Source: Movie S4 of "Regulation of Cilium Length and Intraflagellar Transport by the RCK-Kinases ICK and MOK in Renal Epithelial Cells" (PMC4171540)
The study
The authors use mouse inner medullary collecting duct cells (IMCD-3, renal epithelium) to ask whether two kinases, ICK and MOK, have a role in primary cilium length and in intraflagellar transport (IFT), the microtubule-based transport system of cilia. They film several fluorescently tagged IFT proteins in living cells.

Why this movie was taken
It is one of a set of live recordings, one per tagged protein. Here a cilium of an IMCD-3 cell from a clonal line stably expressing IFT20-GFP is filmed; IFT20 is a component of IFT complex B. No kinase knockdown or drug is mentioned in the caption. Single greyscale panel; brightness reports IFT20-GFP. There is no separate marker for the cilium, its base or its tip, and none is labelled in the frames. Spinning-disc microscope, 100x objective. The printed clock, read as seconds, runs from 0.000 to 36.594 over 115 frames, about 0.32 s apart. Scale bar 1 µm.

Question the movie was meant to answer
How does the IFT20-GFP signal in the cilium behave over time, in position and brightness?

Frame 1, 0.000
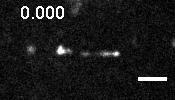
The primary cilium of this kidney collecting-duct cell is a thin rod built on microtubules, and because it makes no protein of its own, the cell must carry building material in and out by IFT. In other ciliated cells, IFT particles gather at the basal body, kinesin-2 hauls them to the tip, and dynein-2 brings them back after they are remodelled there. IFT20 belongs to complex B and also has a Golgi pool, linked in other work to delivery of ciliary membrane proteins. The recording asks how tagged IFT20 moves and redistributes; comparable measurements could reveal whether ICK and MOK tune transport and length.

At this moment, IFT20-GFP is spread unevenly along about 2 µm of cilium. A large, intense pool at one end is probably the base, where particles queue for entry, with a short extension leading into the shaft. A fainter cluster sits mid-shaft, and a streak ends in a compact bright spot at the opposite end, probably the tip. Such discrete clusters fit IFT trains, but one frame cannot tell moving from stalled ones, or give direction. The dim spot about 1 µm beyond the presumed base could be a centriolar, vesicular or Golgi pool; nothing here identifies it.

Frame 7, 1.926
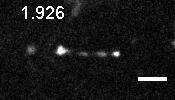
Retrograde IFT probably dominates what can be seen here, if the larger pool is the base. The IFT20-GFP streak behind the presumed tip separates from the tip spot, condenses into its own cluster and creeps roughly 0.1 µm baseward in 1.9 s. The mid-shaft cluster shifts the same way by about half as much, and the short extension beside the base fades into a taper, perhaps as its particles rejoin the basal pool. Both end pools hold position, so drift of the whole cilium does not explain this.

These clusters average about 0.05 µm/s or less. In other work IFT88 averages about 0.4-0.6 µm/s in IMCD3 cilia, while olfactory neuron cilia are slower, with retrograde IFT near 0.14 µm/s and some particles almost stationary (PMC4284812). Dynein-2-driven trains may be pausing or pulling against resistance, though redistribution within a cluster or a slight tilt of the shaft could contribute. The persistent tip spot suggests a reservoir where complex B waits or is remodelled; whether the departing cluster came from it is not visible.

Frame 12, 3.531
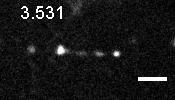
Slow baseward movement of IFT20-GFP continues in the shaft, while the two end pools stay put. The cluster nearest the presumed tip creeps another 0.1 µm or so (about 0.06 µm/s) and stays compact, widening the gap behind the tip spot. The mid-shaft cluster shifts by roughly 0.08 µm (about 0.05 µm/s), but dims and spreads. Both are well below the several tenths of a µm/s reported for IFT in other IMCD3 cilia; a similarly bright train at 0.5 µm/s would have covered about 0.8 µm in this interval, and none is seen.

The clusters probably contain slowly pulled or repeatedly pausing retrograde trains. The mid-shaft cluster may be loosening as its particles move at different rates, or leaving focus; bleaching alone would not spare its neighbour. The presumed tip spot sends out no visible new cluster, which fits a retained complex B pool. The taper beside the base persists with only flicker, so return of its particles to the basal pool remains unproven.

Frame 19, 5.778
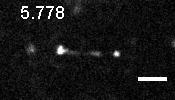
The mid-shaft IFT20-GFP cluster is probably completing a slow retrograde run toward the base. Its signal thins into a faint streak and shifts baseward step by step until, by about 5.1 s, it continues into the taper beside the basal pool, an apparent shift of 0.25-0.3 µm, or just over 0.1 µm/s. This favours loosening and transport over simple loss of focus, and gives better support to particles rejoining the basal pool. New complexes leaving the base could also lengthen that taper, however, and the basal pool is too bright to show a small gain.

The cluster nearer the tip follows at about 0.04 µm/s, covering roughly 0.1 µm, then dims and stretches late in the interval, much as the mid-shaft cluster did before it. Dynein-2 trains may be fragmenting or their particles separating as they travel, though bleaching and focus may add to the dimming. The presumed tip pool stays fixed, with no clear replacement cluster leaving it.

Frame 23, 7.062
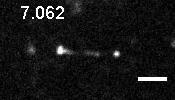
The IFT20-GFP cluster nearer the presumed tip is coming apart, and its front is heading baseward faster than its rear. Its leading edge extends by roughly 0.1 µm over the interval (about 0.1 µm/s), while a small bright remnant at the rear barely moves. The cluster becomes a longer, fainter streak, which strengthens the earlier idea that particles separate as they travel. Probably some complexes engage dynein-2 while others stay paused or tethered, though two overlapping trains unresolved by the microscope could look the same.

Beside the presumed base, the taper's faint far end draws in by about 0.1 µm and its near part becomes more distinct. The dim gap between taper and streak thus shifts baseward too, which favours particles returning to the base over new ones leaving it. Neither end pool moves, and the presumed tip pool still releases no clear new train, so it again behaves like a retained store of complex B.

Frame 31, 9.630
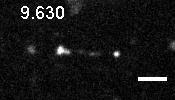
The IFT20-GFP streak in the shaft now breaks in two, fitting the earlier idea that its particles travel unequally. By about 8.3 s a faint leading piece is separate; it then keeps heading baseward and fades, having covered about 0.25 µm since 7.1 s, at roughly 0.1 µm/s. The rear piece's brightest part shifts baseward by nearly 0.2 µm as its original rear spot fades, while its trailing edge hardly moves. Dynein-2 is probably carrying the leading complexes steadily, while most of those behind are pulled only intermittently or stay paused.

Beside the presumed base, the taper shortens by about 0.1 µm and condenses into a brighter, distinct lobe abutting the basal pool. Returning particles may be crowding at the transition zone, the gate just above the basal body, before passing through. This qualifies the earlier suggestion of rejoining: they gather next to the pool without visibly merging, and an outbound train assembling there could look similar. The presumed tip pool stays fixed and releases no visible train.

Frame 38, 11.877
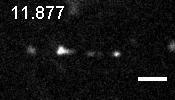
A second batch of IFT20-GFP probably reaches the base, repeating the earlier mid-shaft run. The faint leading piece stays separate at first, then by about 10.3-10.9 s is linked to the lobe beside the basal pool. By 11.2 s the gap it occupied is dark and the lobe has become a longer taper. If this is the same material, it moved about 0.2 µm baseward at roughly 0.1 µm/s. The lobe also spreads outward and loses its distinct edge, so some of its particles may be moving back into the shaft to meet the arrivals. This weakens the idea of steady crowding at the transition zone.

The rear piece divides again: its brighter part creeps only about 0.05 µm baseward, leaving a dim remnant near the old trailing edge. Dynein-2 probably draws complexes off piecemeal while others stay paused. The presumed tip pool loses roughly a tenth of its signal in place, while the basal pool and the spot beyond it do not fade. Bleaching or a whole-field focus change therefore explains this poorly; a few complexes may have left too thinly spread to follow, or the tip alone may have tilted out of focus.

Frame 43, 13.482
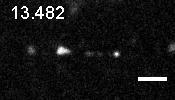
The second IFT20-GFP batch stays gathered beside the presumed base, and only its faint far end changes. The taper draws in by about 0.05 µm, so taper and basal pool form one compact wedge, while the part nearest the pool keeps its brightness. Particles at the trailing end may be catching up with those near the transition zone or dropping below detection. The wedge still does not show whether particles pass the gate or only pile against it, and no outbound train leaves it.

Farther out, the two remaining groups persist rather than empty from the shaft. The rear piece's brighter part creeps about 0.05 µm baseward at unchanged brightness, and the remnant behind it stays put and even becomes slightly clearer. Paused or tethered complexes probably sit behind others that dynein-2 is still pulling slowly. The tip pool stays fixed; by 13.5 s a very faint fringe appears on its shaft side, close to the noise, with no train separating.

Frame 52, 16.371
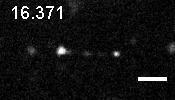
The second IFT20-GFP batch now appears to merge with the presumed basal pool, a step the earlier notes could not show. The wedge first loosens, its outer part dimming and trailing a faint fringe into the shaft at about 14.4-14.8 s. Its bright shoulder then draws in, and by 16.1 s the pool is rounder and more evenly bright, with only a thin tail left. Retrograde complexes have probably crowded near the transition zone and then joined the store at the basal body. The shoulder lies close to the resolution limit, however, so passage through the gate is not proven, and some particles may have dispersed outward or bleached.

In the shaft, the leading remnant creeps about 0.1 µm baseward (roughly 0.03 µm/s), while the piece behind it fades to a barely visible line. Dynein-2 may still be pulling a few complexes intermittently. The presumed tip pool holds its place, and no distinct new train leaves it, so the shaft empties without visible replacement.

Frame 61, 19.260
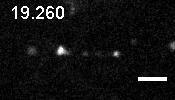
IFT20-GFP beside the presumed base rearranges without visible arrival or departure. Its thin tail forms a small lobe at about 17.3 s, and by 18.0-18.6 s the round pool has become more wedge-shaped, but the signal neither gains brightness along the adjoining shaft nor reaches farther into it. Complexes near the transition zone are probably shuffling over distances the microscope can barely resolve. This neither confirms nor undoes the apparent merger of the second batch, and the shaft just beyond stays nearly dark.

Farther out, the leading remnant stays compact, brightens slightly until about 18.0 s, then steps about 0.05 µm baseward by 18.6 s and begins to dim. The piece behind it remains a faint, diffuse patch that shifts by a similar amount. Most complexes here are probably paused, with dynein-2 engaging only briefly. The presumed tip pool stays fixed and dims no more than the basal pool and the spot beyond it, which fits bleaching, with no resolved train leaving.

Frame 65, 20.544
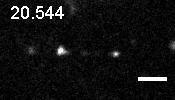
The shaft now holds very little concentrated IFT20-GFP, leaving the cilium's signal almost entirely in its two end pools. The leading remnant loses about a quarter of its signal and spreads after 19.9 s, yet stays detectable as a weak patch about 0.8 µm from the basal pool, with only a slight baseward shift; the piece behind it is barely visible. The last paused complexes may be separating, or a few may be coming off the microtubules. Dim spots outside the shaft fade less, so bleaching or focus probably contributes but does not explain all of the loss.

At the presumed base, the shoulder tightens slightly, restoring a compact wedge. With no visible cluster feeding it, this looks like local regrouping near the transition zone, and no outbound train leaves. The presumed tip pool keeps its position but by 20.2-20.5 s is a little elongated toward the base. Complexes may be starting to assemble for retrograde departure, but the change is near the resolution limit and nothing has separated.

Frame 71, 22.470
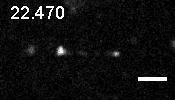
IFT20-GFP draws in again at the presumed base. The wedge's shaft side retracts by about 0.05 µm (roughly 0.03 µm/s), first becoming a blunt shoulder and by 22.5 s leaving a compact pool with a dim fringe along the shaft. Complexes near the transition zone are probably regrouping with the basal store. Since similar small changes have come and gone before, I would not count this as a completed import or exit step; the fringe could equally be a few particles slipping back outward.

The faint mid-shaft patch persists, about as bright as before, and shifts baseward by no more than about 0.05 µm, so its remaining complexes look mostly paused.

The presumed tip pool loses nearly a fifth of its signal while staying in place, but the spot beyond the base does not fade and the basal pool fades only slightly. Bleaching or a whole-field focus change therefore explains little of it. Weak signal on the tip pool's baseward side suggests that a few complexes are leaving it, although nothing has separated and a local tilt of the tip remains possible.

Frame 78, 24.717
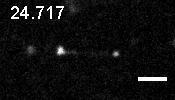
Baseward transport resumes in the shaft. The faint mid-shaft IFT20-GFP patch begins to stretch and shift toward the presumed base after about 22.5 s, and by 24.7 s it forms a dim streak joined to the basal pool. If this is the same material, it has covered roughly 0.3 µm at about 0.15 µm/s. That resembles the two earlier batches and suggests that paused complexes re-engaged dynein-2, so "mostly paused" described only a temporary state. New complexes leaving the base could also contribute to the streak, and the basal pool shows no clear gain.

At the presumed tip, the baseward fringe comes away as a very faint patch. It is separate by about 23.4 s, some 0.3 µm from the tip pool, and edges another 0.1 µm or so baseward by 24.4 s. The tip pool dims as the distal shaft gains a similar amount of signal, while the spot beyond the base does not fade. A few complexes have therefore probably left the tip store for retrograde transport, the first sign of replacement for the emptied shaft. The patch is only a few times brighter than the noise, so its size and path are uncertain.

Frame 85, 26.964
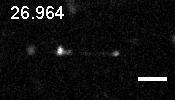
A third small batch of IFT20-GFP is probably arriving at the presumed base. The dim streak beside the basal pool draws in its far end by about 0.15 µm (under 0.1 µm/s) while brightening, and becomes a distinct lobe from about 26.3 s. Shortening with brightening fits retrograde complexes crowding near the transition zone, as in the earlier batches. The basal pool loses its shoulder and narrows over the same period, however, so some of the lobe's material may have slipped outward from it; no merger or departing train is seen.

The remnant that had stalled behind the main group is probably moving too: a faint mid-shaft patch shifts about 0.2 µm baseward (roughly 0.1 µm/s), reaching 0.9 µm from the basal pool by 27.0 s. Farther out, a second faint patch gathers about 0.45 µm from the presumed tip, and the tip pool becomes dimmer and elongated toward the base, losing proportionally more signal than the basal pool or the spot beyond it. This strengthens the earlier sign that the tip store releases complexes for dynein-2 to carry back. Both patches are only a few times brighter than the noise, so their identities from frame to frame are not secure.

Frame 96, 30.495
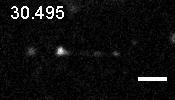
The presumed tip store now appears to release IFT20-GFP as a retrograde batch, the clearest departure so far. By 27.6-28.2 s, a brighter streak reaches about 0.6 µm baseward from the tip pool. Its front then hardly advances while its rear pulls away, opening a gap by 29.9 s and leaving a compact cluster by 30.5 s. The tip pool dims as the streak forms; brightening in the shaft favours redistribution over bleaching alone. Complexes have probably left on dynein-2 and bunched behind a paused leading group. The rear edge averages roughly 0.15-0.2 µm/s, but uneven fading within the streak could exaggerate that speed. This supports the earlier hint of replacement and resembles the separation seen in the first two seconds.

The weak mid-shaft spot shifts only slightly baseward before fading into a thin line. At the presumed base, the third batch's lobe draws into a compact wedge, consistent with crowding near the transition zone; passage through the gate remains unproven.

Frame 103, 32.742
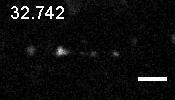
The newly released retrograde batch advances in an uneven way while gathering material. The compact IFT20-GFP cluster moves roughly 0.1 µm baseward by 31.5 s (near 0.1 µm/s), then slows to about half that speed. Early in the step it trails a faint extension toward the presumed tip, which is gone by 32.1 s, and the cluster brightens by about a fifth even as the basal pool fades, so lagging complexes have probably caught up with it. Such unequal progress suggests dynein-2 engaging intermittently, and helps explain the slow averages measured earlier.

Ahead of it, the thin mid-shaft line resolves from about 31.5 s into a dim spot that stays put, probably paused complexes left from the earlier mid-shaft group. The tip pool keeps its place, sends out no second train, and regains perhaps a quarter of its signal by 32.1 s. Incoming complexes too dim to resolve could restock it, though a local focus change could look the same.

At the presumed base, the wedge loosens into a dimmer pool with a broader shoulder toward the shaft. As in earlier cycles, this looks like local rearrangement near the transition zone; nothing visibly enters from the shaft or leaves.

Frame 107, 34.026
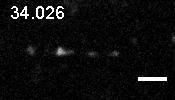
The basal pool is probably sending IFT20-GFP out along the shaft. A faint tail appears beside it at 33.1 s, then brightens and by 34.0 s reaches about 0.15-0.2 µm beyond the earlier shoulder, while that shoulder thins. The dim spot ahead of the retrograde cluster is still in place when the tail starts, and the stretch between spot and tail stays dark throughout. A retrograde arrival would have had to cross that gap unseen, so outward movement from the basal store, perhaps an outbound train moved by kinesin-2, fits better. A single fast, dim arrival cannot be excluded.

The dim spot is gone by about 34.0 s, after becoming linked to the retrograde cluster behind it. The cluster creeps only about 0.05 µm baseward (roughly 0.04 µm/s) but brightens by about a third, so the two groups have probably joined. From 33.7 s the presumed tip pool also dims and extends slightly toward the base. A second batch may be starting to leave, but nothing has separated.

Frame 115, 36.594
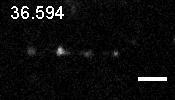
IFT20-GFP from beside the presumed base now spreads outward, the first visible movement that fits anterograde transport. The tail formed in the last interval sheds a faint patch, clear of it by about 35.0 s at 0.55-0.6 µm from the basal pool. The tail then fades as signal extends toward the middle of the shaft, meeting the retrograde cluster by about 35.6-36.3 s. The outward advance is roughly 0.1-0.15 µm/s. The signal rises first on the tail's side, which favours an outbound group, probably on kinesin-2; some complexes running ahead of the retrograde cluster may also contribute, and the patch is faint.

The released cluster moves about 0.15 µm baseward (roughly 0.06 µm/s); it dims until about 35.3 s, then brightens after the outward signal reaches it. The tip pool stays elongated toward the base until about 35.6 s, then contracts to a compact spot, leaving a very faint patch about 0.3-0.35 µm into the shaft. This fits a few particles departing on dynein-2, but the signal is near noise.

Over the whole recording, IFT20-GFP keeps fixed end pools and moves between them in slow, intermittent, mostly baseward steps, with one faint outbound run near the end. The base and tip identities remain inferred.

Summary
The cilium depends on IFT, in which, in other ciliated cells, kinesin-2 carries complexes to the tip and dynein-2 returns them. Here IFT20-GFP keeps two fixed pools about 1.9 µm apart, the larger probably at the base and the smaller at the tip, with faint batches moving between them. A cluster separates from the tip pool by 1.9 s. The mid-shaft cluster ahead of it reaches the basal taper by about 5.1 s. The tip-side cluster then splits: a leading piece reaches the base at about 10-11 s, while its main part creeps on, almost pauses in mid-shaft until about 22.5 s, and reaches the base by 25 s. That one group thus takes about 25 s to cover some 1.1 µm. The tip sheds a faint patch at 23-24 s and a larger batch at 27.6-30.5 s, when it loses about half its signal as a streak forms beside it. This batch creeps to mid-shaft by 36.6 s. From 33.1 s a tail grows from the basal pool and a faint patch spreads outward to meet it, probably an outbound group. Near the base, signal repeatedly gathers and spreads, without proof of passage through the transition zone.

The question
The movie answers this partly. In position, IFT20-GFP stays concentrated in two stationary end pools, while shaft clusters move mostly toward the brighter pool, at about 0.02-0.15 µm/s with pauses (0.000 to 11.877; 22.470 to 36.594). Only one faint movement the other way is visible (33.1 to 36.6), at about 0.1-0.15 µm/s; dimmer trains could be missed. In brightness, the tip pool loses about 70% of its signal, the basal pool about 35% and the spot beyond the base about 30%. Bleaching can explain much of the latter two, but the tip falls in steps while they hold (about 11, 21-22 and 27-30 s), which favours export. The basal pool is saturated early, so its losses and gains are partly hidden. Fluorescent structures look about 0.15 µm wide against the printed bar, narrower than expected for GFP, so lengths and speeds may be understated by about a third unless the images were sharpened. Calling the movement retrograde depends on unlabelled ends; if they were reversed, it would be anterograde. One cilium cannot show whether ICK or MOK matters.

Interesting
1. IFT20-GFP repeatedly lingers about 0.8-0.9 µm from the basal pool (0.000, 19.260, 26.964, 32.742), and two groups then speed up to 0.15 µm/s or more. This could be a preferred pausing site, such as a change in microtubule structure or a membrane contact. Confidence is low to moderate. Kymographs from many cilia, matched to electron tomography, would test it.

2. The tip pool is drained faster than it is restocked. Confidence is moderate, because a local tilt of the tip could mimic export, and the tip regains some signal at 30.5-32.1 s. Photobleaching the tip to follow recovery, with raw intensities and a bleaching control, would test it.

3. Batches move slowly and unequally, pausing and splitting, below the 0.4-0.6 µm/s reported for IFT88 in IMCD3 cilia (PMC4284812). A companion recording of GFP-BBS8 also shows a slow run toward its brighter pool, near 0.06 µm/s, so slowness is not peculiar to this cilium or IFT20. Dynein-2 may engage intermittently, or the imaging or scale may be at fault. I am fairly sure of the slow apparent motion, but not of its cause. Two-colour imaging with a dynein-2 subunit and base and tip markers, with a checked scale, would test it.

